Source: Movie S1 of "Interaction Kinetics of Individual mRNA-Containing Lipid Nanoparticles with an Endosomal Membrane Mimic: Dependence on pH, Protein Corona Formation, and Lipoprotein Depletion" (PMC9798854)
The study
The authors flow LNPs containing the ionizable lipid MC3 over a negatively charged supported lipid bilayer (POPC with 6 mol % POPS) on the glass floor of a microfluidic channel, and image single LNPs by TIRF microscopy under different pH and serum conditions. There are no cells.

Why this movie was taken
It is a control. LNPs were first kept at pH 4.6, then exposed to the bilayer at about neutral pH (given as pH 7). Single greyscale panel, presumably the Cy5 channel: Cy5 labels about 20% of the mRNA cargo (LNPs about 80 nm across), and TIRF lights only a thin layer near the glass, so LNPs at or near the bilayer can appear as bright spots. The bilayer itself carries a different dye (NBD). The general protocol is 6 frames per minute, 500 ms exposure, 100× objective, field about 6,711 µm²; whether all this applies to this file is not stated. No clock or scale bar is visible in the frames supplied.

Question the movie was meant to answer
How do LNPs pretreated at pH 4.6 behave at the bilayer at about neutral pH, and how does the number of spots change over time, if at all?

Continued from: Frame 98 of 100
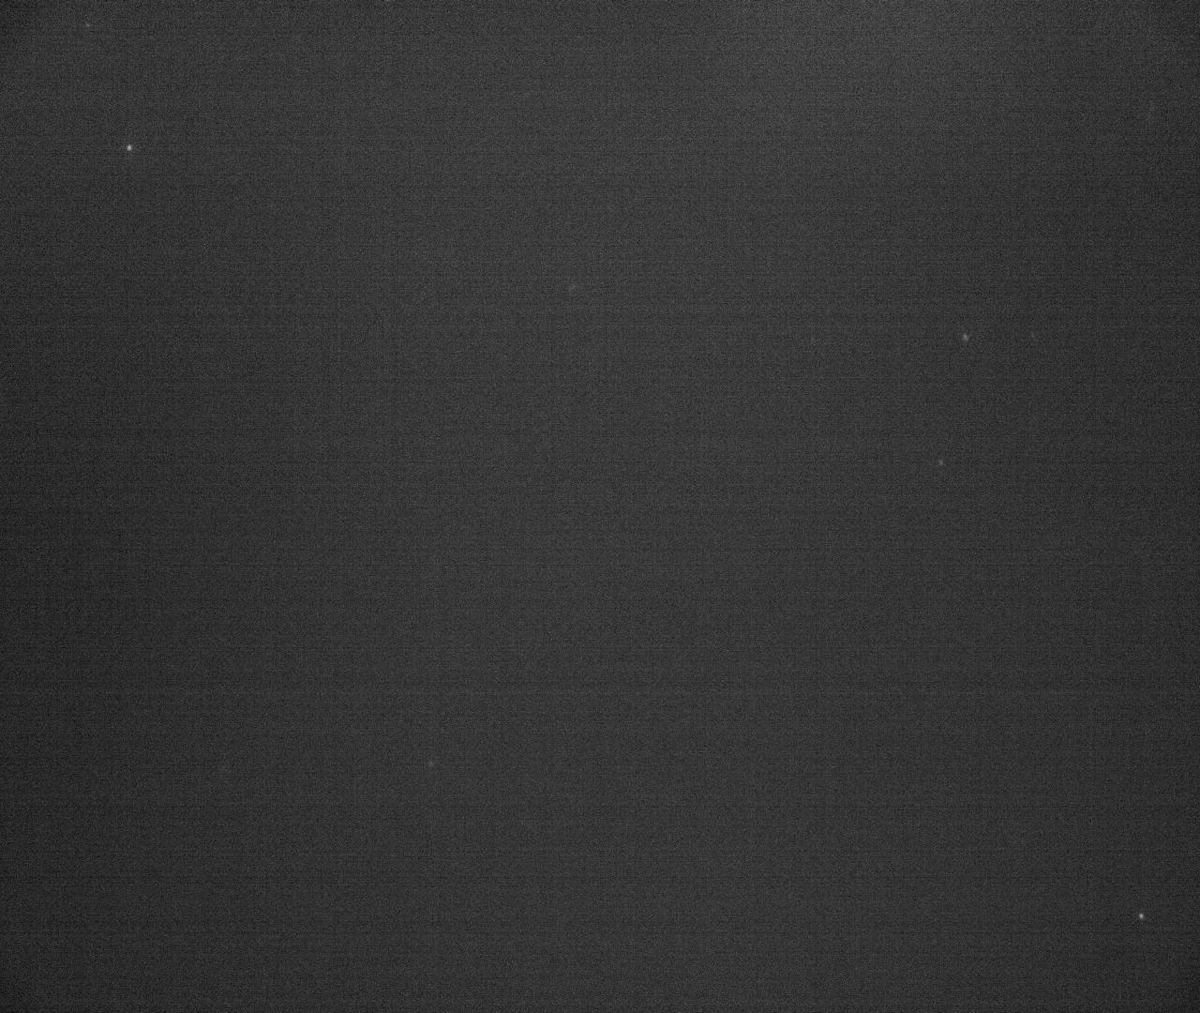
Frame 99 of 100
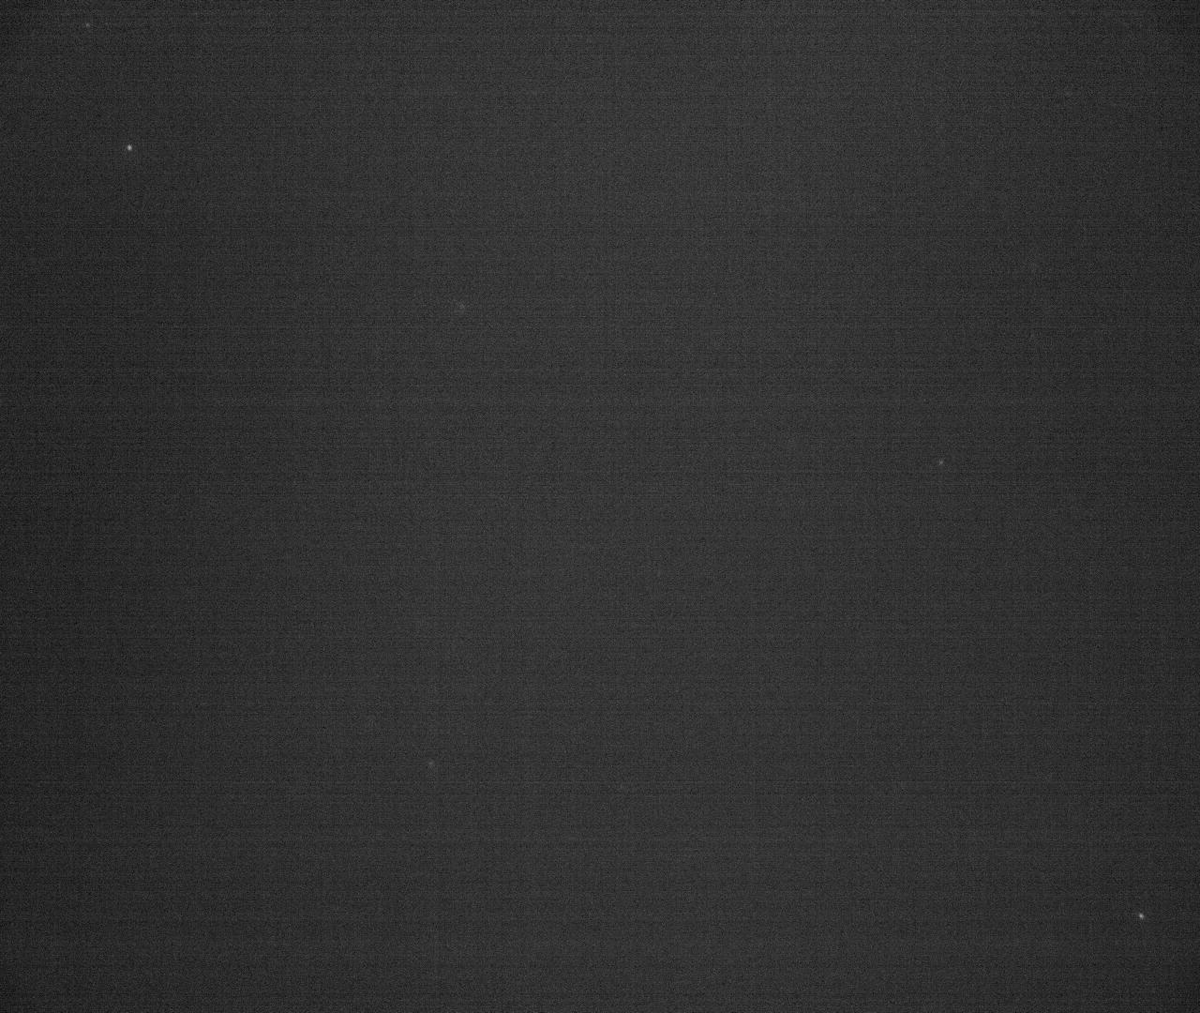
The bilayer fails to keep its clearest late visitor: the compact Cy5-mRNA spot that appeared near the right-half LNP at frame 98 has left its place, with no comparable spot nearby. The particle therefore stayed less than about 20 seconds at the general protocol's rate. Detachment is the simplest explanation, since the five bound LNPs keep their signal through many exposures, making sudden bleaching unlikely. Fusion and rapid mRNA release cannot be excluded, but no spreading cloud or docked remnant supports them.

This visitor was brighter than the neighbouring bound LNP, so more labelled mRNA, or possible particle merging, does not by itself secure binding. What probably matters is the number of membrane contacts, or meeting a bilayer defect.

The upper-middle smudge is also gone, and another faint one appears about 8 µm away, if the stated field applies; it could be the same loose particle or a new one. The five LNPs remain fixed, so brief contact still far outnumbers lasting capture.

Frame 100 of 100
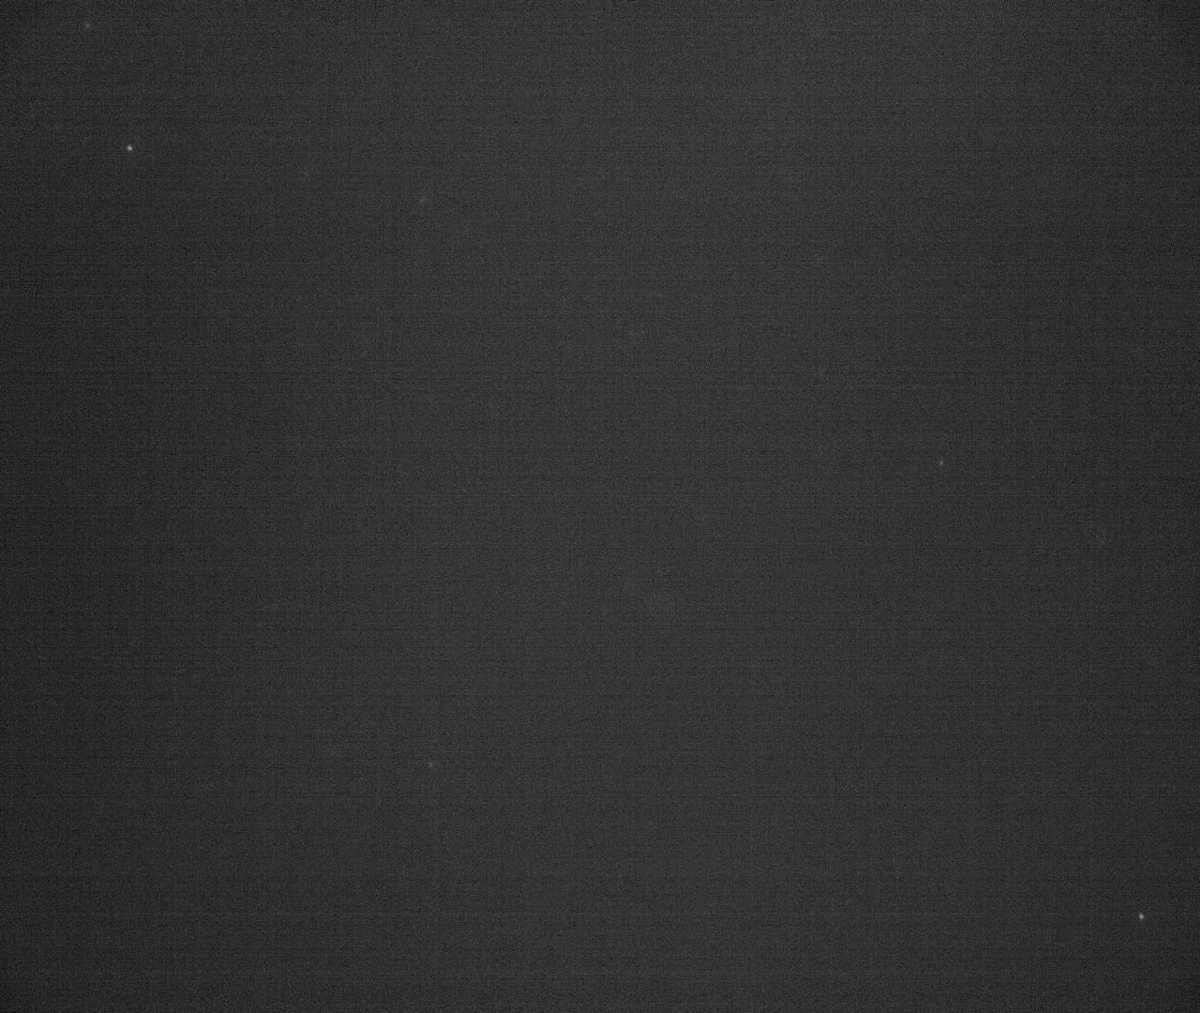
The bilayer ends with the same five clear LNPs bound, while loose contacts briefly become more numerous. About seven faint Cy5-mRNA-like smudges appear well apart, most in the upper and middle field, the most in any frame and more than in the cluster at frame 13, with a broader, very weak haze just below mid-field. If the smudges are LNPs, several different particles are near the surface at once, so supply has not run out. None can be tested further, and the smudge from frame 99 has left its place.

Over about 16 minutes at the general protocol's rate, the number of clear bound LNPs rose from zero to five, all arriving between frames 36 and 72, with none lost and none seen spreading. About five dim points were also captured between frames 61 and 82, so roughly ten particles have bound in all. The clear LNPs faded by about a quarter to a half after landing, smoothly and together, as bleaching would produce, without the sudden drop expected of fusion. Acid pretreatment therefore did not make most LNPs lastingly sticky, which fits MC3 largely losing its charge again near pH 7. Whether the bound few reflect acid-altered particles or bilayer defects needs a comparison with LNPs never exposed to acid.

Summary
LNPs carry mRNA behind lipids including ionizable MC3. Acid charges MC3, which can then pair with anionic lipids such as POPS; near pH 7 most of that charge should be lost. The movie tests whether acid leaves a stickiness that outlasts it. Times assume six frames per minute.

For nearly six minutes the bilayer kept no LNP: only faint Cy5-mRNA-like smudges came and went, about five at frame 13. Clear particles then bound and stayed, the first at frame 36 (about 6 min), the second at frame 54 (about 9 min), and three more at frames 61, 65 and 72 (10 to 12 min). Two of these glided along the bilayer before arresting. No equally clear LNP joined afterwards, although a compact visitor at frame 98 was gone by frame 99. About five much dimmer points were also captured, from frames 61, 65, 73, 80 and 82, and held for minutes. All five clear LNPs remained at frame 100 (about 16.5 min), without spreading. Each lost about a quarter to a half of its signal, gradually, most simply by bleaching.

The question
Partly answered. LNPs pretreated at pH 4.6 bind the bilayer rarely near neutral pH. Clear bound spots rise from zero (through frame 35) to five (frame 72), then stay at five (frame 100); with the dim ones, roughly ten. Most other signals vanish within one or two frames and never build up, so acid did not make most particles that reached the surface lastingly adhesive, as expected if MC3's charge reverses. No bound LNP shows the abrupt loss of cargo signal seen on fusion in related work (PMC11363135), though slow leakage could hide in the fading. The movie cannot say how many LNPs reached the surface, whether the bilayer was intact, whether the dim points are LNPs or single mRNA molecules, or whether the count exceeds that for LNPs never exposed to acid. That needs parallel movies.

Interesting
First, LNPs glide the same way before arresting (frames 59 to 61 and 64 to 65), and a dim one moves, pauses from frame 63 to 66 and moves on. Flow may carry weakly tethered particles until they gain contacts or reach a defect. I am confident of the movement, less of the tethering, since detaching and re-landing would look similar. Faster imaging with reversed flow would test it.

Second, the five LNPs hold position to about a tenth of a micrometre for minutes, while the compact visitor at frame 98 left. LNPs linked only to a fluid bilayer creep measurably (PMC12673520), so these are probably pinned, at bilayer defects or through many contacts. The contrast is clear, its cause unknown. Mapping arrest sites against NBD gaps, and rinsing before adding fresh LNPs to see whether sites are reused, would separate these.

Third, a cloud about 10 µm long appeared at frame 72 and was gone by frame 73. It carried roughly ten times the signal of the brightest bound LNP and was stretched along the glide direction. An aggregate swept past, perhaps formed in acid, fits better than mRNA dispersing from one LNP. The event is clear, its nature only likely. Sizing LNPs after neutralization, and faster imaging with separate lipid and mRNA labels, would test it.

